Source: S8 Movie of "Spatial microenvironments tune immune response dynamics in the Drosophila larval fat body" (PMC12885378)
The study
The authors image live Drosophila larvae to study where and when the fat body makes antimicrobial peptides after bacteria are injected, and test whether heart-driven flow of hemolymph (the insect's internal fluid) matters.

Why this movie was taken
It checks one genetic method meant to stop the heartbeat, overexpression of the potassium channel Ork1 with the larval heart driver NP1029-Gal4 (NP1029>Ork1). Both panels show larvae of this type. Left: a larva without injection (implied by the caption, not stated outright). Right: a larva after mock microinjection (no bacteria), apparently about 6 hours later. The grey signal is green autofluorescence, used to see the heart, a single tube also called the dorsal vessel; there is no added marker. Anterior is to the left. The movie plays in real time; the printed clock runs from 0.00 to 8.91 s over 100 frames, about 0.09 s apart. Scale bar 250 µm.

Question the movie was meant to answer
Does the heart move in each of these two larvae, and if so how?

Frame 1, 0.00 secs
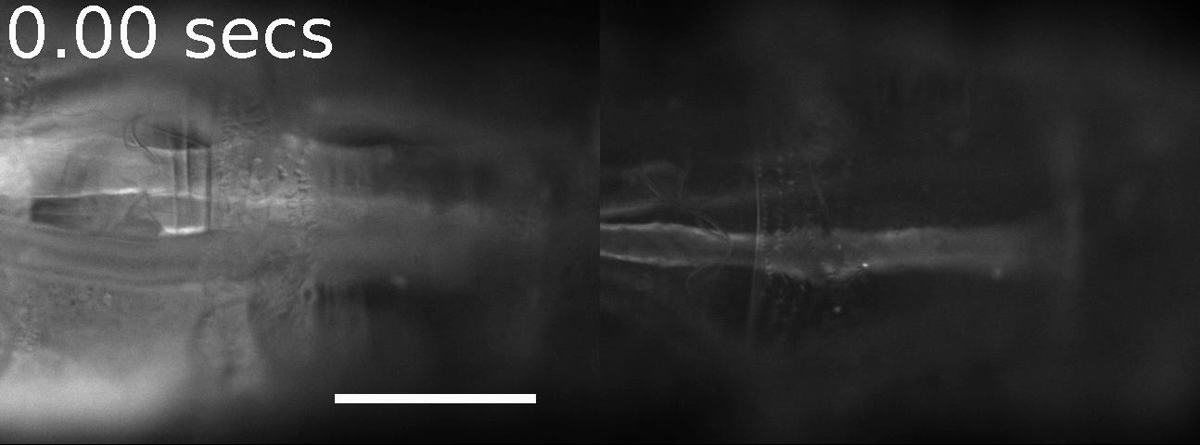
The heart, or dorsal vessel, is a muscular tube under the dorsal midline, one layer of cardiomyocytes thick around a single lumen. In wild-type larvae, hemolymph enters the wide posterior heart through valved openings (ostia), and waves of contraction, mostly running from back to front, drive it through the narrower aorta toward the head. It then returns through the open body cavity, bathing the fat body. The beat starts in the muscle itself and repeats a few times per second, so nine seconds should span many normal beats.

Ork1 is a leak channel open at rest. In the larval heart it normally tunes how slowly the membrane drifts toward its next beat (PMC5362267). Extra Ork1 should let more potassium leave the cardiomyocytes, holding their membrane near the potassium equilibrium potential and making action potentials, and so calcium-driven contraction, harder to trigger. The movie tests whether NP1029>Ork1 achieves this, and whether the heart stays still after mock injection.

At this instant the mock-injected larva's heart shows two autofluorescent walls roughly 40 µm apart anteriorly, blurring posteriorly. In the other larva the heart's outline cannot be followed with confidence among cuticle folds, probable tracheal branches and bright tissue beneath. One frame cannot say whether the visible tube is relaxed or contracted.

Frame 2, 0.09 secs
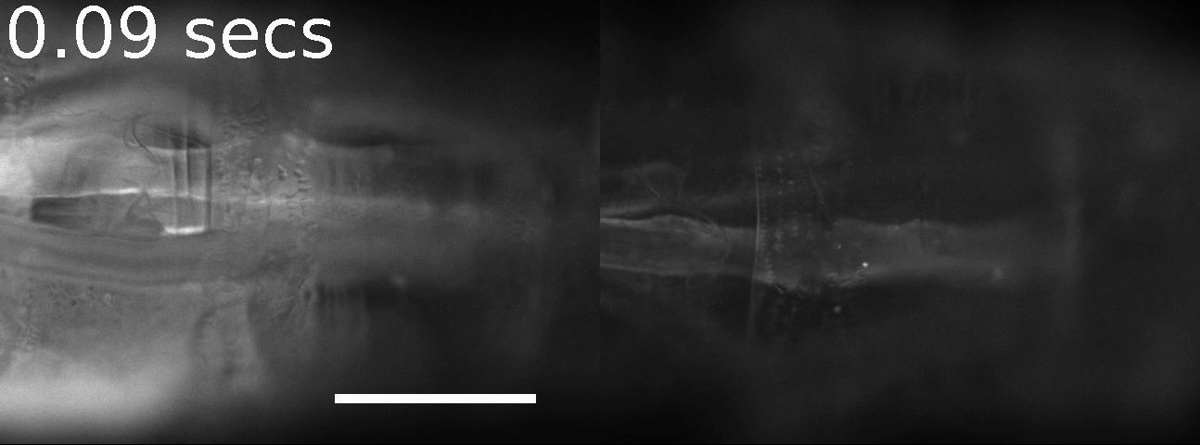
In the mock-injected larva the heart is not still: it widens sharply within 0.09 s, most simply the relaxation after a contraction. Its walls move apart along much of the visible tube, from roughly 37 to 56 µm anteriorly, while spots on the overlying cuticle stay fixed, so the body shifting or being squeezed is an unlikely explanation. The walls also look fainter, probably because they are stretched thinner or have left focus. The first frame therefore caught this heart narrowed, not at rest.

As cardiomyocytes relax, elastic recoil and the suspending alary muscles probably pull the tube open, which would draw hemolymph in through the ostia. If so, Ork1 leak has not silenced these cells: some depolarization still triggers contraction. One widening cannot show a rhythm or wave direction.

The uninjected larva's heart shows no clear change, but this is too short to call it arrested.

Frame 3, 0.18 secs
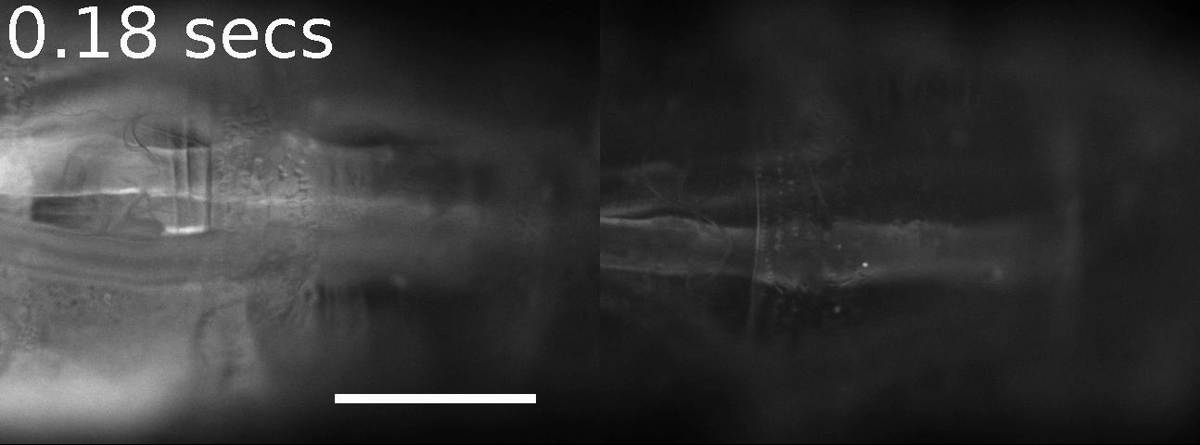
The mock-injected larva's heart has stopped widening and stays open, so the fast relaxation seen a moment ago has given way to a filled or filling phase. Its walls remain nearly as far apart as before, with at most a slight posterior difference that I would not call a new contraction. Extra Ork1 leak would be expected to lengthen such pauses by slowing the drift of the cardiomyocyte membrane back to threshold, but one 0.09 s step is too short to show that: a heart beating a few times per second could also spend this long open.

In the uninjected larva, the bright edges near the midline hold their positions. The faint shading beside them changes a little, perhaps from deeper tissue shifting under the cuticle, but no matched movement of two opposing heart walls accompanies it. This larva still gives no evidence of a beat, though 0.18 s could be less than one cycle.

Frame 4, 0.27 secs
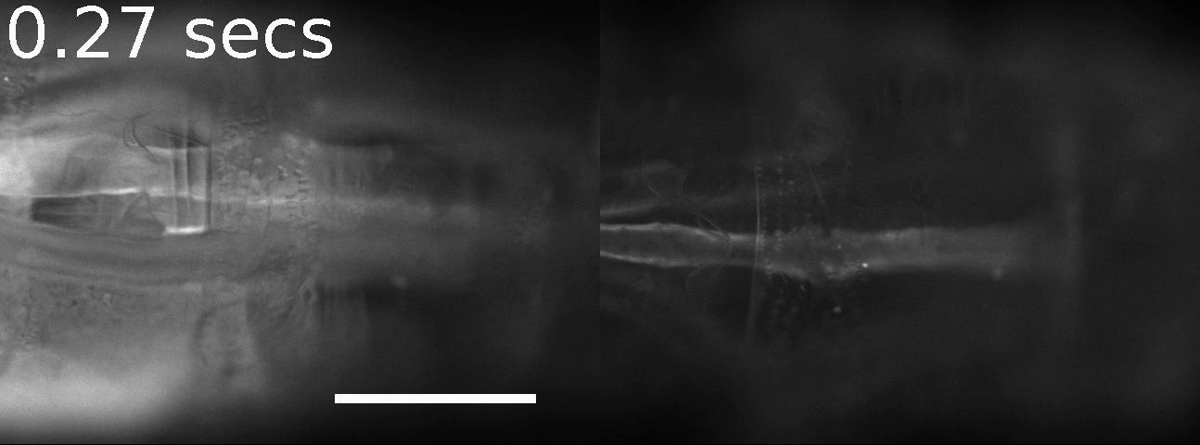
The mock-injected larva's heart contracts: after staying open for two frames, the tube narrows within 0.09 s. Both walls move inward along most of the visible length, from roughly 57 to 36 µm apart anteriorly, while spots on the cuticle stay in place, so the heart muscle is moving rather than the body. The walls also sharpen anteriorly, as they were in the first frame, which supports the reading that they fade when stretched or out of focus.

The cardiomyocytes therefore still depolarize and admit enough calcium to shorten, probably because Ork1 leak is too weak here to hold them below threshold. Such narrowing should expel hemolymph, though no flow is visible. The narrowed state returns about 0.27 s after the first frame, suggesting a few beats per second; one interval cannot establish rhythm. The length narrows too nearly together to reveal wave direction.

The uninjected larva's heart shows no clear wall movement over this full cycle of its neighbour, strengthening the case for arrest.

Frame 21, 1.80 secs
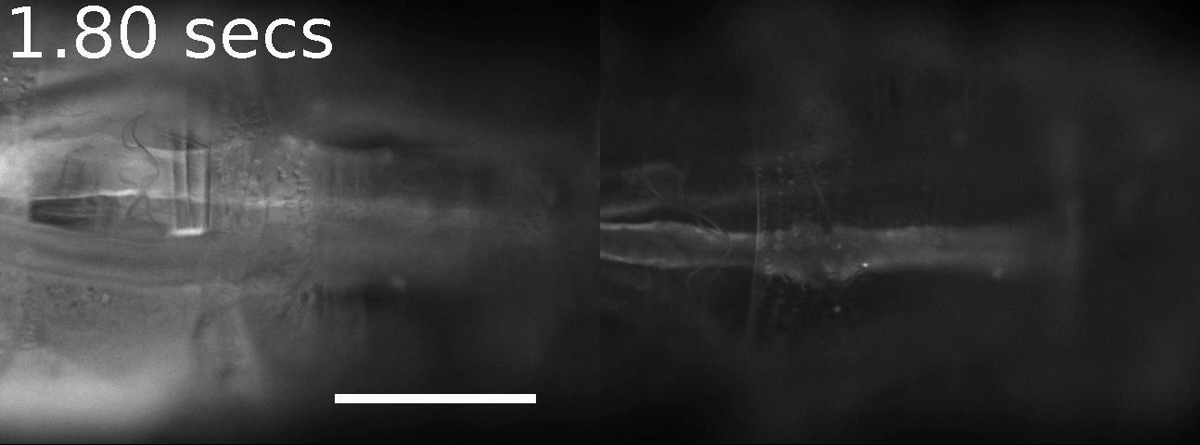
The mock-injected larva's heart keeps beating, so the earlier contraction was not an isolated twitch. It is narrow at 1.53 s, opens sharply by 1.62 s with its walls fading, is partly drawn in again at 1.71 s, and by 1.80 s is narrow and sharp-walled, as at 0.27 s. Six beats fit between 0.27 and 1.80 s, or one every 0.25 to 0.26 s, close to four per second. Its cardiomyocytes therefore still repolarize and refire quickly, probably because Ork1 leak in this animal is too weak to clamp them below threshold.

In the uninjected larva something does move, but not at that rhythm. From about 1.1 to 1.35 s the tissue under the posterior midline darkens by about a quarter and the midline ahead of it dims more weakly, while tissue behind brightens by about a tenth. The dark patch begins to recover after 1.5 s. The bright edges flanking the midline farther forward stay 45 µm apart throughout, and no pair of walls closes. A gut movement or body-wall twitch shifting bright tissue under the cuticle fits best, though an isolated heart twitch with walls out of focus cannot be excluded. With one animal each, the difference cannot be assigned to mock injection rather than variable Ork1 effect.

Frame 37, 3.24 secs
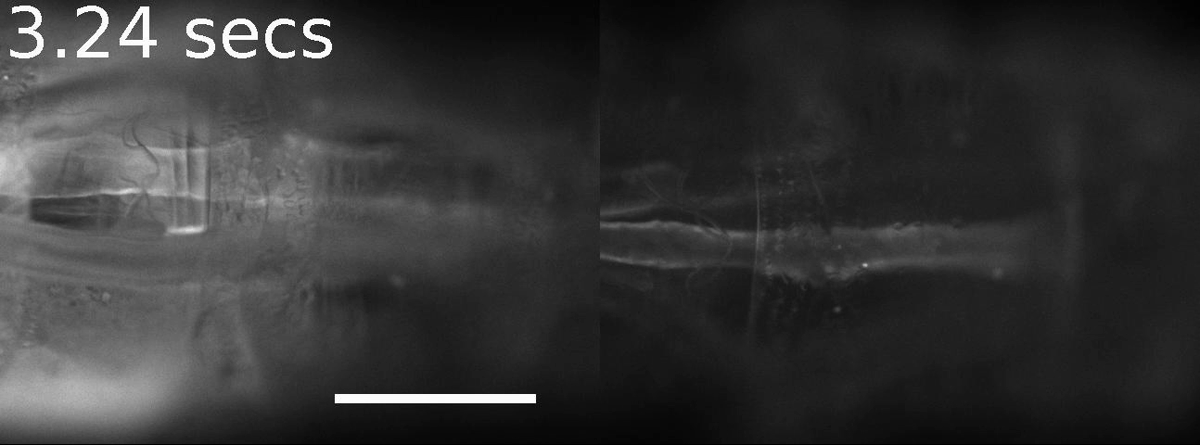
The mock-injected larva's heart is still beating with no sign of running down. It is narrow at 3.06 s, springs wide with faint walls by 3.15 s, and has largely closed again by 3.24 s. The wide phase fills only one time point here rather than two, but with about three samples per beat this is probably timing rather than a shorter filling phase. The similar rate and excursion suggest the cardiomyocytes still cycle reliably through depolarization, calcium entry and recovery, so Ork1 leak is probably too weak in this animal to suppress them.

In the uninjected larva the posterior midline, which had recovered from its earlier dimming, darkens again between about 2.9 and 3.15 s. The change is about half as deep, again with brightening behind, and it starts some 1.9 s after the first. The anterior midline dims too. The bright edges flanking the midline change spacing by under 2 µm. Two such events could be gut contractions or body-wall twitches moving bright tissue toward the tail. A very slow, weak heartbeat is a less likely alternative, because no pair of walls opens and closes, but poor wall visibility keeps it possible. Nothing here follows the neighbour's rapid beat.

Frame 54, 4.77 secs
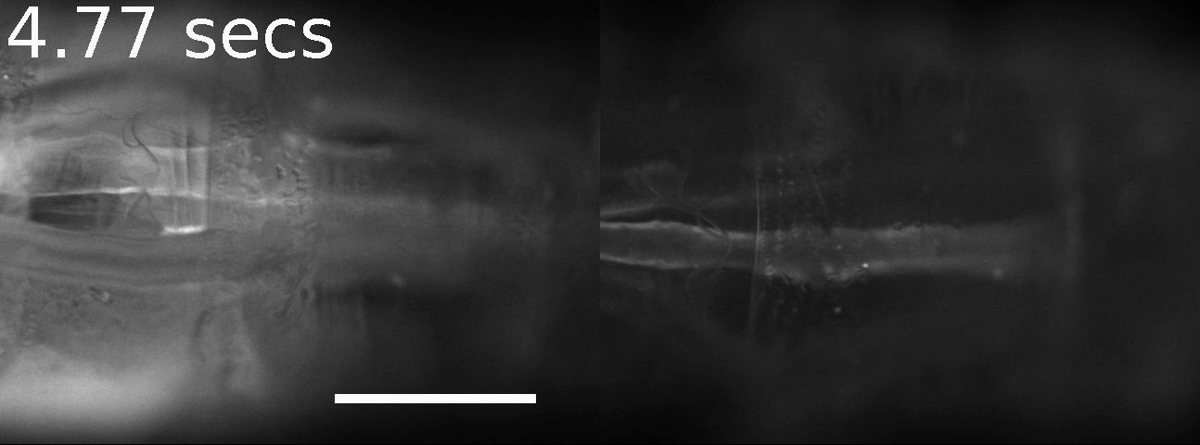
The mock-injected larva's heart is in the same working state as before, so its cardiomyocytes have sustained rhythmic contraction for nearly five seconds. It is closing at 4.50 s, narrowest at 4.59 s, wide and faint by 4.68 s, and mostly closed again at 4.77 s, with an excursion much like the earlier ones and a repeat still near 0.25 s. Ork1 leak therefore shows no sign of progressively slowing the beat here.

In the uninjected larva, the dimmed posterior midline has recovered by about 3.6 s, so that event was brief. The tissue around the midline has also rearranged slowly: fine transverse cuticle folds have smoothed out since 3.24 s. Near the end an internal tissue edge beside the midline starts to slide toward the head, about 6 µm between 4.50 and 4.77 s, without reversing. A small body-wall contraction or relaxation, or pressure from the gut, could do both. No paired wall movement accompanies them, so they are not the rapid beat seen next door. Arrest remains the best reading, though weak or rare contractions could escape detection.

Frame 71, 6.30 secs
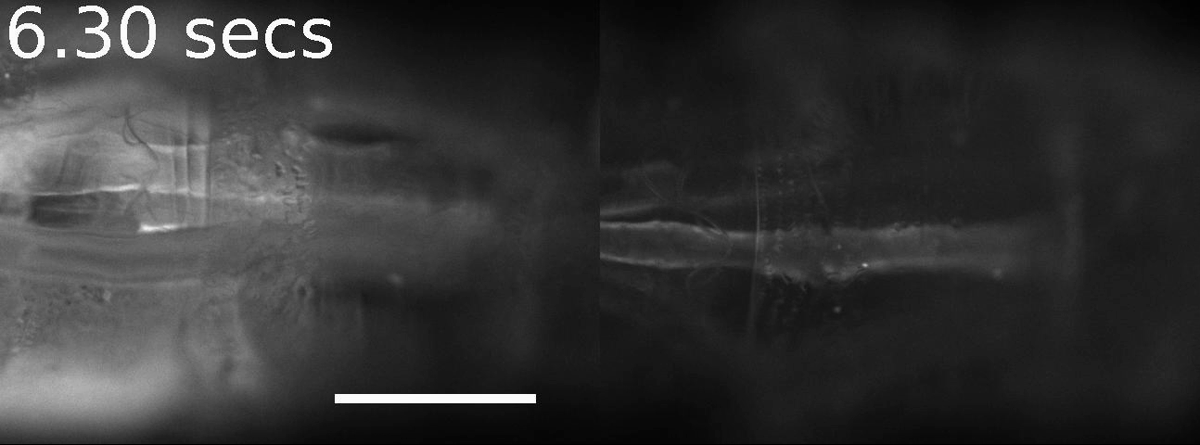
The mock-injected larva's heart remains in its steady beating state, so its cardiomyocytes are still refiring reliably past six seconds. It is closing at 6.03 s, narrow with sharp walls at 6.12 s, wide and faint at 6.21 s, and mostly closed again at 6.30 s. The excursion and rate resemble earlier beats, giving no sign that Ork1 leak is progressively suppressing excitation.

In the uninjected larva, an internal tissue edge beside the midline has slid about 30 µm toward the head since 4.77 s, while the transverse cuticle folds above it barely moved. It creeps about 5 µm further between 6.03 and 6.30 s, without reversing as a beat would. Slow gut movement or a small body-wall contraction probably pushes fat body or another soft tissue beneath the cuticle. The posterior midline does not dim abruptly again in this interval, so the two earlier events have not become a rhythm. No opposed heart walls open and close, so arrest remains the best reading. This sliding also shows that the larva's internal tissues can move without a visible heartbeat.

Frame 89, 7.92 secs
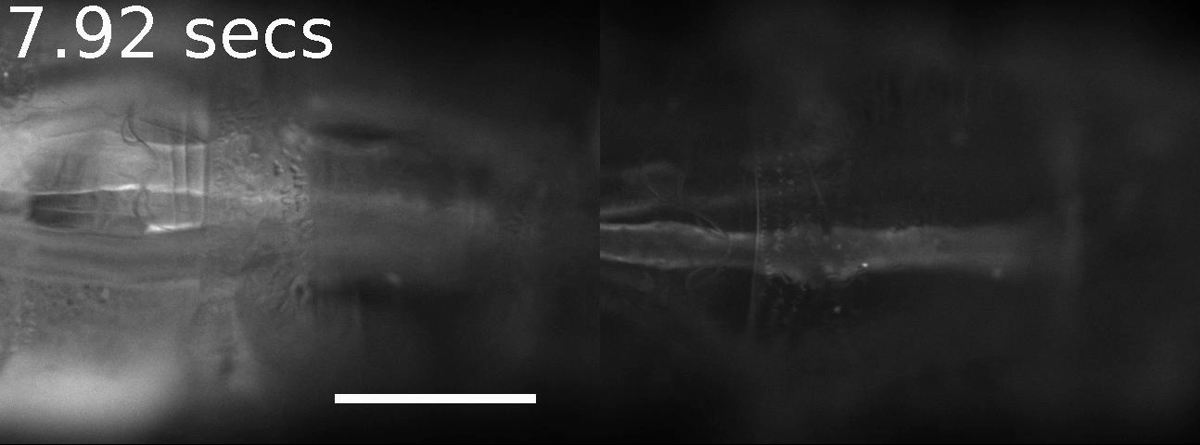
The mock-injected larva's heart is still beating in the same way close to eight seconds: it is narrow with sharp walls at 7.65 s, wide and faint at 7.74 s, closing again by 7.83 s and narrow at 7.92 s. Neither the excursion nor the repeat near 0.25 s has clearly declined, so the Ork1 leak in this animal still leaves its cardiomyocytes able to fire and recover on every sampled beat.

In the uninjected larva, the internal tissue edge beside the midline has slipped roughly 10 µm back toward the tail since 6.30 s, undoing part of its earlier forward slide, while the overlying folds barely moved. From 7.65 to 7.92 s it is nearly still. A soft tissue drifting back and forth over seconds points to gut movement or body-wall muscle rather than cardiac contraction. No paired heart walls open and close, so arrest still fits best, though a weak beat could go unseen.

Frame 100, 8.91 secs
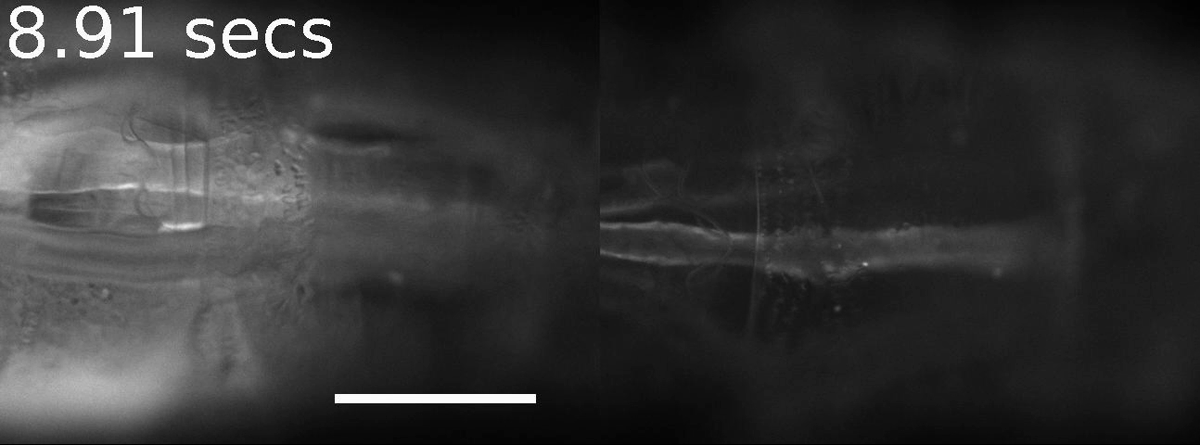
The mock-injected larva's heart ends the movie still beating. It is narrow with sharp walls at 8.64 s, opening at 8.73 s, wide and faint at 8.82 s, and narrow again at 8.91 s, matching the first cycle in excursion. It has made about 35 beats, each near 0.25 s, and the rate has fallen by only about 2 percent. The Ork1 leak is therefore not holding these cardiomyocytes below threshold.

In the uninjected larva, the soft tissue edge beside the midline slips another 15 µm or so toward the tail, mostly before 8.64 s, then nearly stops, as gut or body-wall movement would produce. The two bright edges flanking the midline stay about 45 µm apart through the neighbour's whole beat; if they are heart walls, that heart is not beating at a normal rhythm.

So NP1029>Ork1 apparently stops one heart but not the other. Injection might restore beating, perhaps through wounding, stretch or altered hemolymph ions, but variable Ork1 expression or different timing could also explain it. In other work, larval hearts driven to overexpress ORK1 with Hand4.2-Gal4 kept beating, on average faster than UAS-ORK1 controls (PMC12386602), so escape from this leak without injection is plausible. Repeated imaging of the same larvae before and after injection would separate these.

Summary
The larval heart is a muscular tube that narrows to expel hemolymph and widens to refill. Extra Ork1 should leak potassium from its cardiomyocytes and hold them below the threshold for contraction. In the mock-injected larva, this silencing fails during the movie. Its walls stand about 37 µm apart anteriorly at 0.00 s, 56 µm at 0.09–0.18 s and 36 µm again at 0.27 s, while cuticle spots stay in place. It repeats this about 35 times up to 8.91 s, at 3.9 beats per second, slowing by only about 2 percent. That is close to the wild-type larva in the study's S4 Movie, at about 3.6 per second. Both rates assume that sampling every 0.09 s has not disguised a faster beat.

In the uninjected larva, I found no opposed opening and closing of heart walls and no comparable rhythm. Steady movement of only about 0.6 µm either way, at a wild-type rate, would have shown at the sharp edges near the midline. Other tissue did move. The posterior midline dimmed abruptly twice, near 1.1 and 3.0 s, recovering each time, and an internal tissue edge slid some 30 µm headward by 6.30 s before mostly returning. Hemolymph flow itself is not visible.

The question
The mock-injected larva's heart moves, narrowing and widening nearly four times per second. Compare 0.00 with 0.18 s, then 3.06–3.24, 6.12–6.30 and 8.64–8.91 s. The uninjected larva's heart shows no detectable regular beat. Its two brief dimmings (1.08–1.35 and 2.88–3.15 s) and slow tissue shifts (4.77, 6.30, 8.91 s) lack paired wall movement and are probably not cardiac. The movie therefore answers clearly for the mock-injected larva and partly for the uninjected one, whose heart walls are hard to identify and could hide weak or rare contractions. NP1029>Ork1 thus does not guarantee arrest after mock injection. With one larva each, and apparently no view of the same animal before and after, the movie cannot show that injection restarted the heart.

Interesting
1. The beating heart loses about a third of its diameter, which for a round tube would more than halve its cross-section. Excitation-contraction coupling therefore seems largely intact despite Ork1. Larval hearts overexpressing ORK1 with another heart driver also kept beating, faster on average than UAS-ORK1 controls (PMC12386602). I am confident of the narrowing, less so of the cause. Measuring Ork1 and cardiomyocyte voltage or calcium in the same larvae, before and after injection and in uninjected, age-matched larvae, would separate low expression or compensation from an injection or timing effect.

2. About half a millimetre of this heart contracts almost together. Because the beat is so regular, many cycles can be combined, and the timing then differs by less than about 15 ms along the tube, with no steady delay from back to front. Excitation may spread quickly, or cells may fire nearly together; I am unsure which. Imaging at several hundred frames per second, with a calcium reporter, would reveal direction and speed.

3. In the uninjected larva, soft tissue slides some 30 µm and mostly returns over seconds, and the midline twice dims as tissue behind it brightens. Gut or body-wall muscle could thus stir hemolymph without a heartbeat. The movements are clear; the stirring is a guess. Tracking injected beads in arrested larvae, with and without body-wall paralysis, would test it. A heart-wall marker would also show whether the two dimmings were rare heart twitches.

